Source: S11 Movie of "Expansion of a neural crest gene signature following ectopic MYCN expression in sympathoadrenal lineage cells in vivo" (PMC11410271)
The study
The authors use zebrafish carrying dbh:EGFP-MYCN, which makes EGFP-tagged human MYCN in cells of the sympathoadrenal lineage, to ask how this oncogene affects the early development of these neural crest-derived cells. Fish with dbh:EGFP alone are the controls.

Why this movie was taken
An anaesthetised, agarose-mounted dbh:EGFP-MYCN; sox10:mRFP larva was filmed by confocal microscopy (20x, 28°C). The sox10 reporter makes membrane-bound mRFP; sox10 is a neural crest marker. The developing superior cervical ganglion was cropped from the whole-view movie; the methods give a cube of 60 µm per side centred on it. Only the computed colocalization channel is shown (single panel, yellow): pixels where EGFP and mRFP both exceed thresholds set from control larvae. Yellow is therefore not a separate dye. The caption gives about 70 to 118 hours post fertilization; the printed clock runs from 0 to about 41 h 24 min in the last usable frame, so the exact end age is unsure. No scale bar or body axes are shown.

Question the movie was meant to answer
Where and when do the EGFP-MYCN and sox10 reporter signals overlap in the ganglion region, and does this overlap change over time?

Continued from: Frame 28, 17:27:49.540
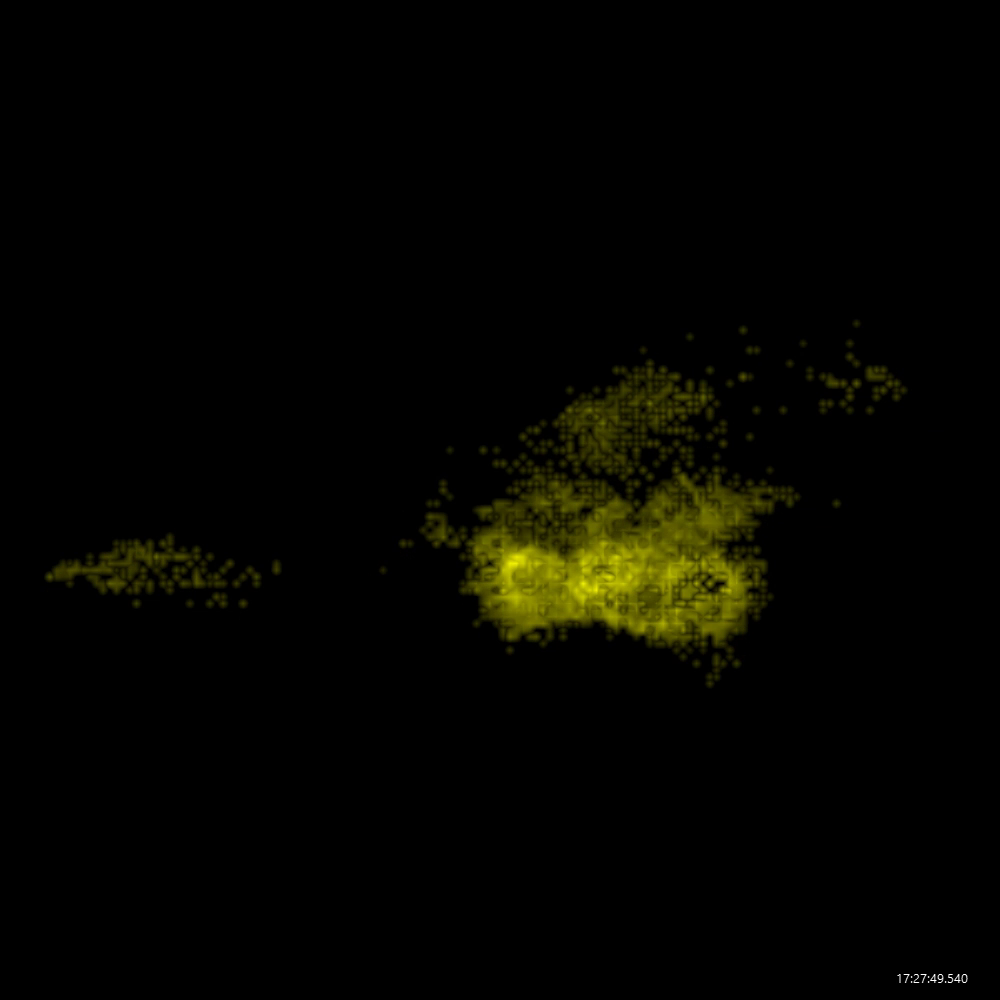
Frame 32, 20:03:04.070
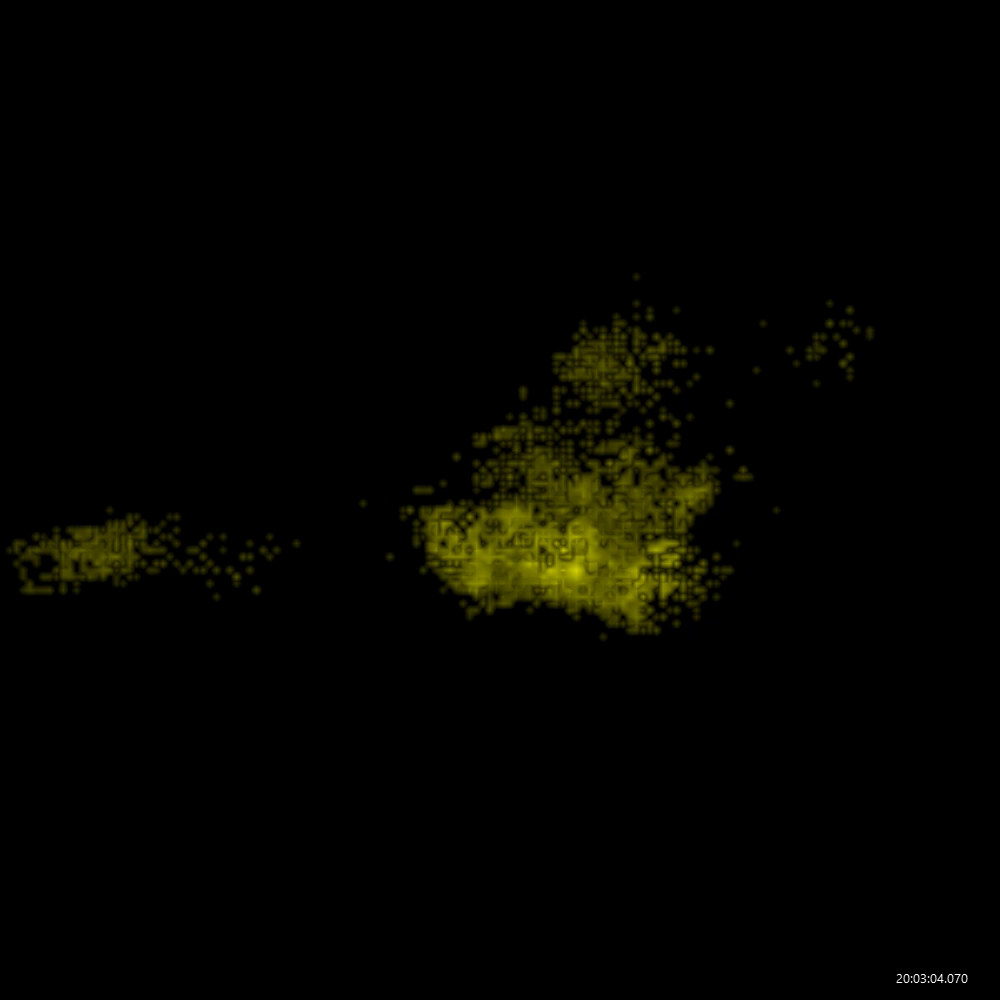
The ganglion's overlapping cells dim more broadly than before: strong EGFP-MYCN/sox10:mRFP overlap shrinks by about half between 17:27 and 18:45 and reaches roughly 40% of its earlier extent by 20:03, leaving a patchier body with its maximum near the waist. Both reporters fall in this larva's separate channels, mRFP by about a fifth and EGFP-MYCN slightly less, so greater depth is possible as well as falling reporter. The far neighbouring group meanwhile becomes denser than at 17:27, which argues against uniform bleaching.

The rounded lobe beside the smaller group opens into a forked outline by 18:45, then breaks into specks by 20:03. The cell itself does not leave: the EGFP channel keeps three bright, round cells in a row, with the lobe's cell still about 7 µm from the middle one (if the crop spans 60 µm). It is therefore losing overlap, probably because its mRFP drops below threshold, rather than retracting.

The mound becomes rounder and sits about 2–3 µm farther from the ganglion, joined only by specks of overlap, although weaker EGFP-labelled cells still fill the space between. Weak overlap spreads along the ganglion's near flank, while the whole tissue drifts by a few micrometres.

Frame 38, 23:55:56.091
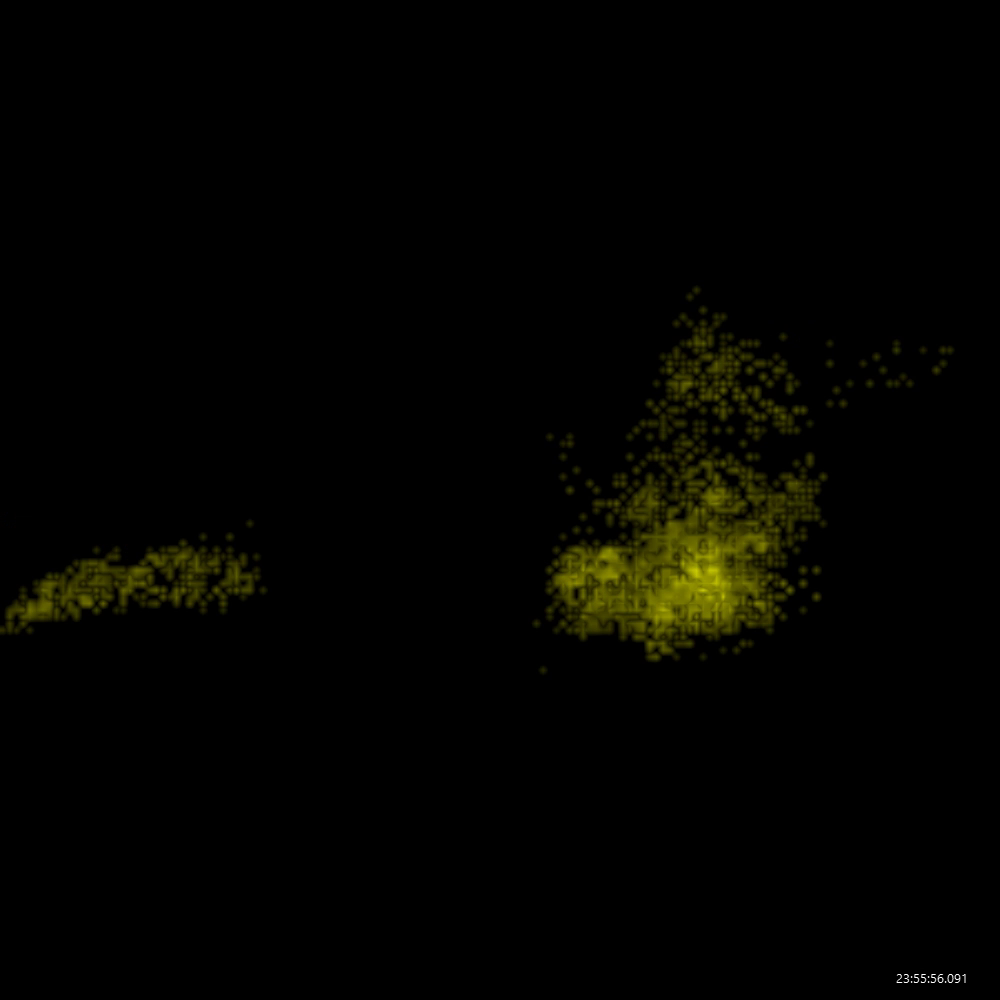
The ganglion's overlapping cells gather into a rounder body as the two projections on the side away from the neighbouring group draw in. A notch still separates them at 20:41. The lower one shortens over the next two frames, and by 22:38 it has blended into a rounded margin that persists to 23:55. This is real packing: in this larva's EGFP channel the outermost of the three bright cells tucks in against the middle one, closing from about 7 µm to 4 µm by 20:41 and 3 µm by 22:38 (if the crop spans 60 µm). The gap to the neighbouring group does not shrink, so uniform foreshortening from tilt is unlikely.

The strongest EGFP-MYCN/sox10:mRFP overlap flickers but recovers near the former waist, although the larger group's far end stays weaker. Beneath the flicker, mRFP in the ganglion keeps slipping while EGFP-MYCN holds nearly steady, which fits slowly falling sox10 reporter. The mound thins in overlap, but EGFP-labelled cells still bridge it to the ganglion, so its cells are losing the mRFP half of the signal rather than drifting away. After 23:17 everything shifts together by about 8 µm, which points to larval movement rather than migration.

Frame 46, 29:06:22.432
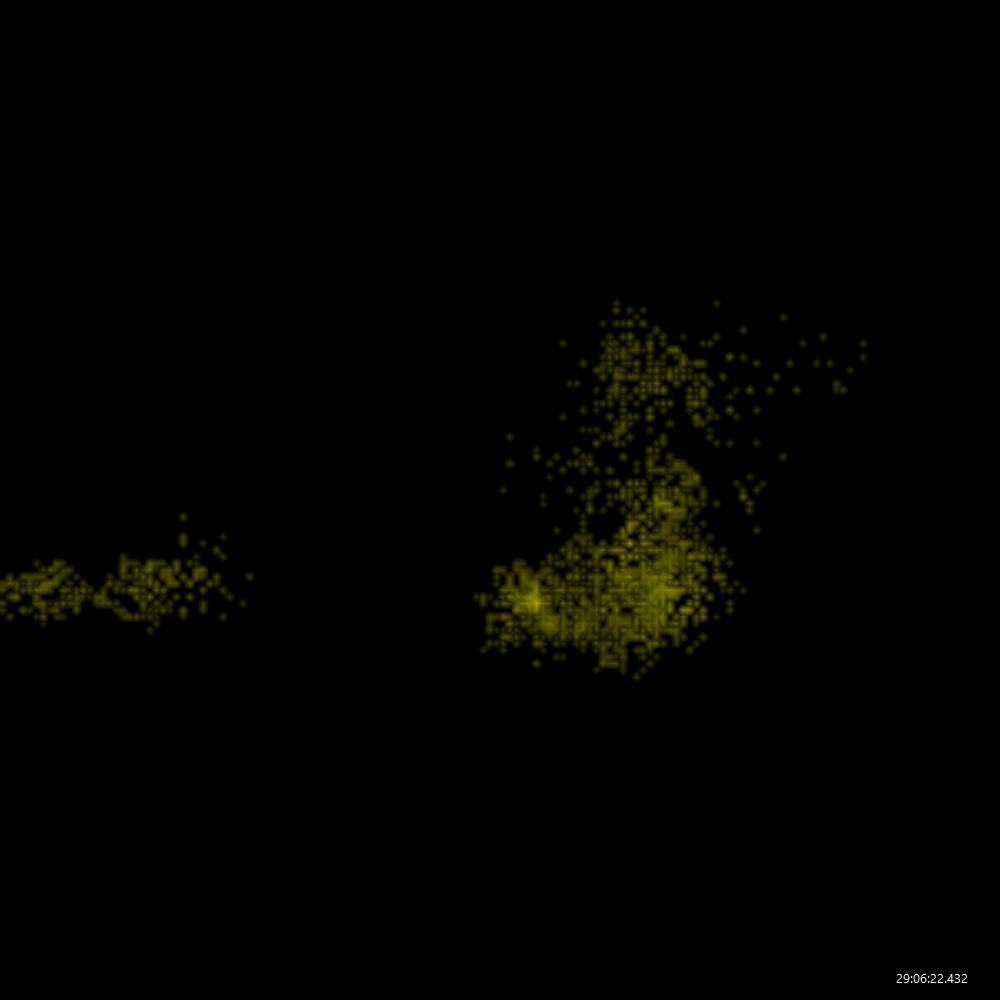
The ganglion's cells lose strong EGFP-MYCN/sox10:mRFP overlap gradually. The bright core survives at 24:34, fades by 25:52 and has not recovered by 29:06, except for a small patch at the end facing the neighbouring group. That group also thins and pinches in two. This larva's separate channels show which reporter leads: ganglion mRFP falls by more than a third while EGFP-MYCN falls by about a sixth. Two other mRFP-positive structures in the field stay nearly steady, so uniform bleaching is unlikely. Five hours is long enough for reporter turnover or dilution, so falling sox10 activity as cells mature is now the better reading, though greater depth of the ganglion alone remains possible.

At that same end, overlap forms a ring about 4–5 µm across (if the crop spans 60 µm) around a dark hollow from 25:52 to 27:09. In the EGFP channel a solid bright body lies there, its brightest point in or beside the hollow, so this is probably one small cell with EGFP-MYCN at its centre and membrane mRFP at its rim.

The ganglion, mound and nearby specks shift about 4–5 µm together toward the neighbouring group, which moves less. Growth or tilt fits better than migration.

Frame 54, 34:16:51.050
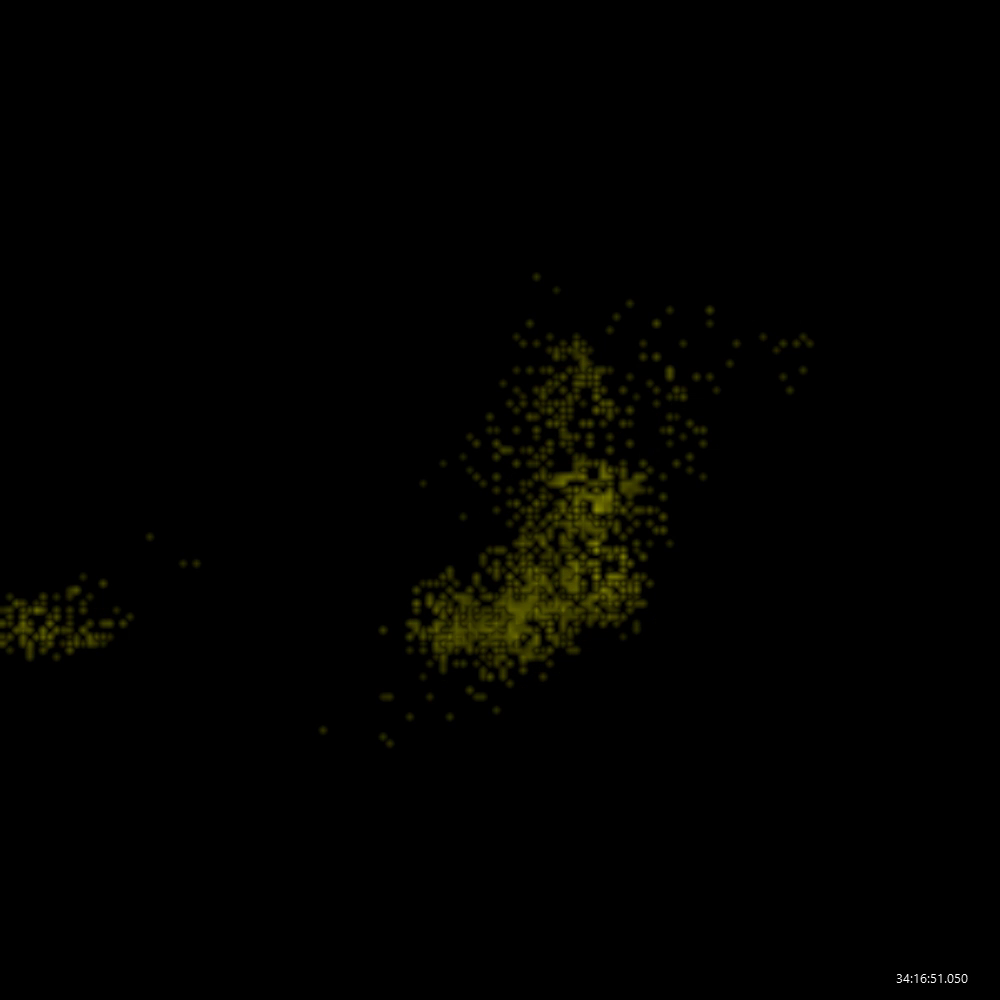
The ganglion's overlapping cells outline a slanting band with a lobe toward the mound. The lobe is a weak arm at 29:06, becomes distinct by 31:41 and persists to 34:16, so it outlasts frame-to-frame flicker. In this larva's EGFP channel the lobe is one of a stack of rounded EGFP-MYCN-labelled cells already running from base to mound at 29:06. The lobe is therefore a cell or two retaining both reporters as their neighbours fade, rather than cells newly climbing the flank; the mound belongs to the same EGFP-labelled mass but stays sparse in overlap.

The bright patch at the end facing the neighbouring group fades by 31:02. Overlap then flares briefly at 32:59, strongest in the lobe and the cells below it, and is gone again by 34:16. Both reporters rise together in the separate channels, which suits a passing change in depth rather than renewed sox10 activity. Apart from that flare, strong EGFP-MYCN/sox10:mRFP overlap has not returned, so the decline looks sustained, and moderate overlap persists past 34 hours.

Ganglion and mound drift together by about 4 µm (if the crop spans 60 µm). The neighbouring group moves slightly farther, partly leaving the crop, so its apparent shrinkage is not cell loss.

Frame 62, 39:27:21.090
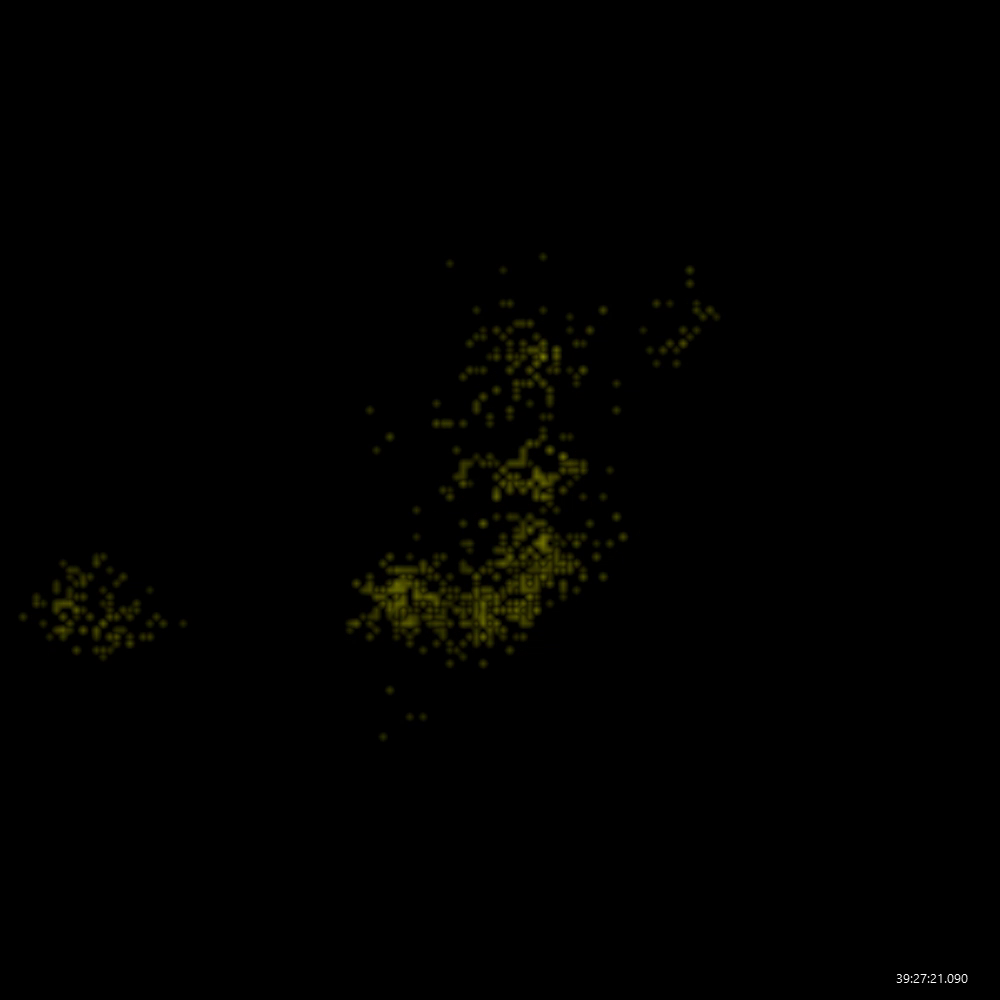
The ganglion's cells lose more EGFP-MYCN/sox10:mRFP overlap, slowly at first and more clearly after 37:30, when the base and lobe thin to patchy speckle. The mound thins too and the neighbouring group stays sparse, so the decline is widely shared. In this larva's separate channels EGFP-MYCN and mRFP now fall together after 37:30. Because mRFP was already low, a small further drop takes it below threshold; maturing cells losing sox10 reporter, greater depth or clouding tissue could all do this. Overlap is weakened, not abolished, after 39 hours.

The lobe is set apart from the mound by a sparse gap from 34:55, and its join to the base also becomes patchy, through changing hollows, but never clears fully. The cells are not coming apart: EGFP-MYCN-labelled cells still form an unbroken mass from base through lobe to mound, so the gaps are places where the mRFP signal fails.

The neighbouring group moves back into the crop while the ganglion drifts toward it, narrowing the gap by about 5 µm (if the crop spans 60 µm). The base does not shorten, so simple foreshortening is unlikely, but growth or local tissue movement fits as well as cell migration.

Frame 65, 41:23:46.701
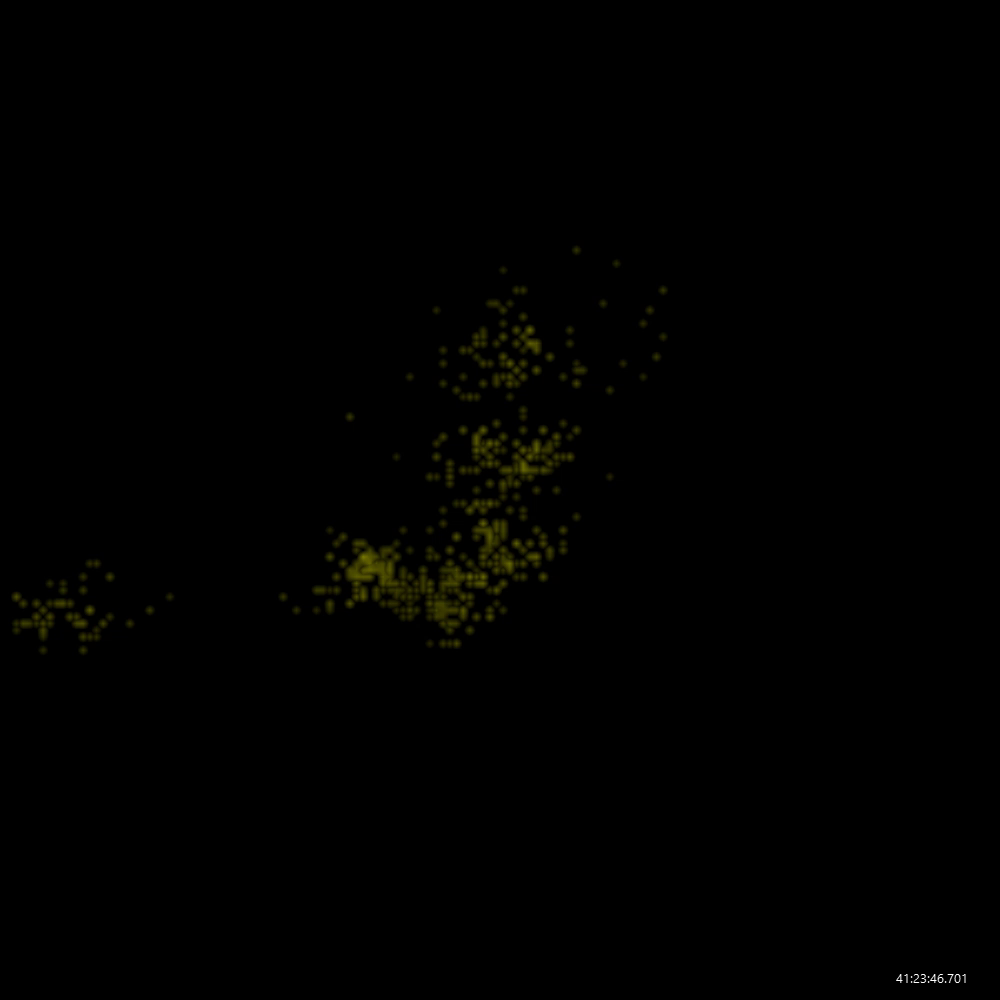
The ganglion's cells carry still less EGFP-MYCN/sox10:mRFP overlap. The base stays fairly well filled at 40:06, then thins to patchy speckle by 41:23. Its end facing the neighbouring group keeps a small, stronger patch throughout, while the lobe changes little, so the latest loss is uneven. Cells there may be keeping both reporters longer, or may simply pack more closely or lie nearer the objective. Thin overlap still links lobe to base, and a sparse gap still sets the mound apart, although EGFP-MYCN-labelled cells fill both.

The ganglion and neighbouring group both shift by about 2 µm (if the crop spans 60 µm) and the gap between them no longer narrows, so their earlier approach is not sustained convergence.

Across the movie so far, strong overlap holds for about 17 hours, more than halves by 20 hours, and is nearly gone by 29 hours, leaving weak overlap that keeps thinning. From about 12 to 29 hours mRFP falls much more steeply than EGFP-MYCN in this larva's separate channels, which fits crest-type reporter fading from cells that keep the dbh-driven transgene. Later both fall, so depth or clouding tissue may contribute. One larva cannot show whether MYCN delays or hastens that loss.

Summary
Sympathoadrenal cells arise from sox10-expressing neural crest, switch on dbh, and in other work lose Sox10 as they become neurons, while glia keep it (in neuroblastoma, SOX10 marks Schwannian stroma, not neuroblasts; PMC7299536). Here the dbh promoter sustains human MYCN, and the movie shows where EGFP-MYCN coincides with membrane mRFP from the sox10 reporter.

At clock 0:00 (about 70 hpf), overlap fills an elongated band in the ganglion region. Over the first 12 hours the cells rearrange: the band nearly divides by 2:35, rejoins by 6:28, and forms a compact, strongly overlapping body by 12:56, while mRFP-labelled nerve strands around it keep their spacing, so tilt is not the cause. The very bright patch at 2:35 is an mRFP imaging fault. One double-labelled cell stretches out and returns between 14:52 and 17:27. Strong overlap then more than halves by 20:03 and is nearly gone by 29:06. The clock runs to 47:13 (about 117 hpf), when only scattered specks remain. Several whole-tissue shifts reflect larval movement or growth, not migration.

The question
Overlap lies mainly in the ganglion body, with weaker overlap in a neighbouring group along its axis and in cells on its flank. It holds strongly for about 17 hours, then declines in ganglion and neighbours alike. The same larva's separate channels show that mRFP leads: from 12:17 to 29:06 ganglion mRFP falls by about 70% and EGFP-MYCN by about 40%. Other mRFP-positive structures stay nearly steady from 23:55 to 29:06, so uniform bleaching is unlikely and sox10 reporter fading from maturing cells is the better reading; depth remains possible. After about 37:30 both reporters fall, so the final loss is not specific to sox10.

In the one dbh:EGFP control larva filmed, overlap covers about 7% of the EGFP-positive area at the start, 1–3% for the next day, and none by 39 hours, against 96%, 72% (24 hours) and 32% (39 hours) here. That suggests MYCN cells keep the crest reporter longer, but mRFP is far fainter across that control movie, so a difference in reporter level or display could do the same.

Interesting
1. The bridge to the neighbouring group opens into a gap by 11:38, in EGFP as well as in overlap, and stays open while the ganglion becomes compact. Crest cells may be sorting into separate clusters. High confidence in the gap, low in sorting. Test: track nuclei in 3D, with and without cadherin inhibition.

2. Overlap outlines hollows at 17:27 and a small ring from 25:52 to 27:09, each at an EGFP-rich cell body. Some single cells therefore probably carry both reporters, and EGFP-MYCN signal also runs along a thin strand (1:56) and a thread beside a nerve tract (3:52), so it is not strictly nuclear. Moderate confidence. Test: high-resolution separate channels with nuclear, neuronal and glial markers.

3. Late gaps in overlap between base, lobe and mound are filled by EGFP-labelled cells, while the ganglion's end facing the neighbouring group keeps a stronger patch at 40:06 and 41:23. Cells may lose the crest reporter at different times. Low confidence, since packing or depth could do this. Test: in situ hybridization for sox10, dbh and neuronal markers, with photoconversion to follow those cells.

